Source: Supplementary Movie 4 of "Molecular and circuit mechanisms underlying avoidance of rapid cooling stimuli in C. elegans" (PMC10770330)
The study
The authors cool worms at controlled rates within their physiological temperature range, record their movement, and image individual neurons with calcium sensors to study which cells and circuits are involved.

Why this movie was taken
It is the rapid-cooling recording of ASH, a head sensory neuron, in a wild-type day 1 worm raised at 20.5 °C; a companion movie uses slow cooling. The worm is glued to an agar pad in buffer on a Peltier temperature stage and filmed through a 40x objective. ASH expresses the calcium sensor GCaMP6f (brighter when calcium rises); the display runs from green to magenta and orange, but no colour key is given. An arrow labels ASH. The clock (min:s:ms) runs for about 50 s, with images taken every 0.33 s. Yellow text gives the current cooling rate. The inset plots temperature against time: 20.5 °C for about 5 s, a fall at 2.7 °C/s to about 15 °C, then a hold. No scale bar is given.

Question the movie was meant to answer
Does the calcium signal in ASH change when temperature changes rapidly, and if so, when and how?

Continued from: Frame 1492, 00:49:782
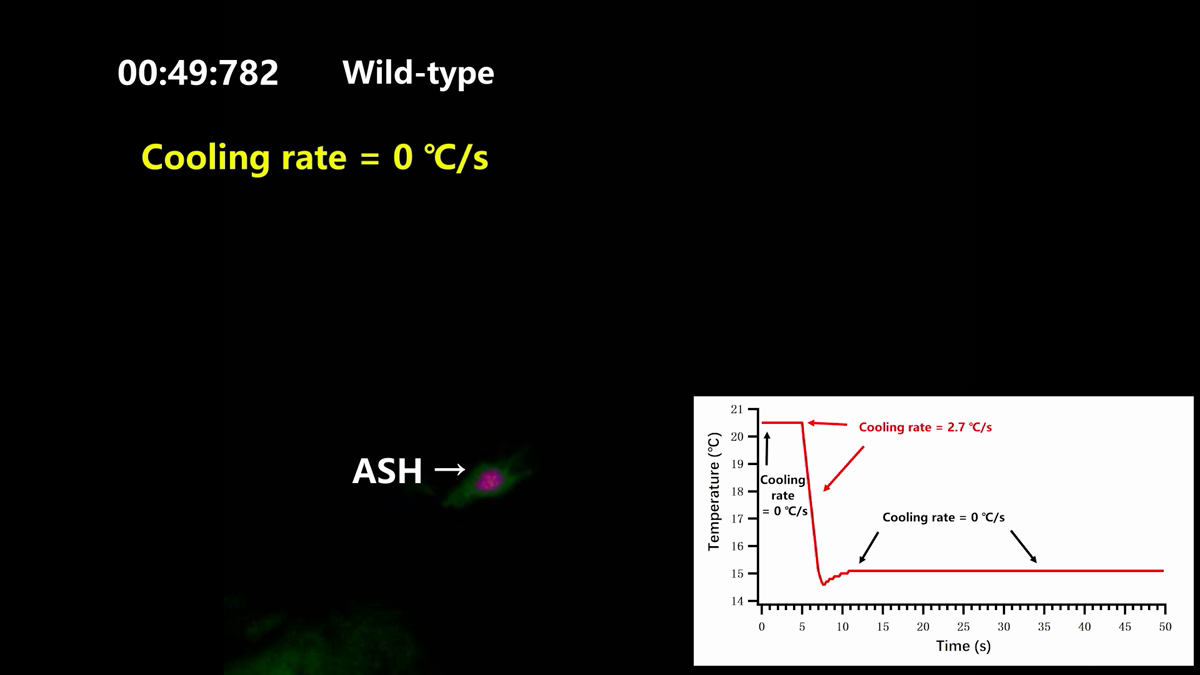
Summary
ASH is a head sensory neuron whose calcium level reflects a balance between entry, largely through voltage-gated channels once the cell depolarises, and removal by pumps and exchangers. At 20.5 °C (0–5 s) ASH gave no transient: GCaMP6f flickered at the centre of the cell body while the whole-cell signal dimmed slowly, by about 1.6% per second. Through most of the 2.7 °C/s fall (about 5–7 s) nothing changed. Calcium began to rise at about 7.0 s, as the stage reached 15 °C and was still falling, and climbed steadily while the stage undershot to about 14.6 °C and rewarmed to 15.1 °C. GCaMP6f peaked at about 10.4 s, roughly 45% above its pre-rise level on the display scale, lost about half of that rise by 15 s and was back near its pre-response level by about 19 s, although the stage stayed cold. ASH showed no second response. Its signal then sank far below the warm baseline, faster from about 30 s as the dendrite vanished, probably through bleaching and defocus. Slow entry outlasting the fall, followed by waning drive, would explain the transient.

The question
Yes, in this worm: ASH calcium rises after rapid cooling, starting about two seconds after cooling begins and peaking about three to four seconds after the steep fall ends, and then declines in steady cold. The frames at 4.9 s (baseline), 7.0 s (onset), 8.9 and 10.9 s (raised) and 19.3 s (largely recovered) show this. The movie answers the timing and direction clearly, but only partly answers what drives the response. The decline at a constant 15.1 °C argues against a simple readout of absolute temperature, yet adaptation to cold could look the same. The slow-cooling movie (0.4 °C/s over a similar drop) shows no comparable rise, which supports dependence on rate, but it is one worm per rate. Response size needs motion-corrected traces from many worms.

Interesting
1. ASH responds late, starting only as the ramp ends. This could reflect tissue lag, a need for a larger accumulated drop, slow signalling inside ASH or input from other neurons; the slight rewarming comes too late to start it. The delay is fairly certain, its cause is not. Test with a temperature probe beside the worm, ramps of different length without undershoot, and *unc-13* or *unc-31* mutants, which impair synaptic and dense-core vesicle release respectively.

2. ASH calcium takes over four seconds to fall halfway, far longer than GCaMP6f unbinding (half-time about 0.3 s at 20 °C in vitro, PMC5138832). ASH in the slow-cooling worm hardly dims over those seconds, so most of this decline is probably biological. Cold-slowed pumps or lingering depolarisation could explain it. Test by evoking ASH with the same chemical pulse at 20 and 15 °C, and by recording its voltage.

3. ASH ends much dimmer than its warm baseline. Cold might lower resting calcium entry or weaken calcium binding by the sensor, but bleaching and defocus are likelier: the dimming began before cooling, the dendrite vanished, and ASH in the slow-cooling worm fades to a similar level without responding. Test with a calcium-insensitive red protein in ASH, focus-tracked imaging, an uncooled control, and a return to 20.5 °C.

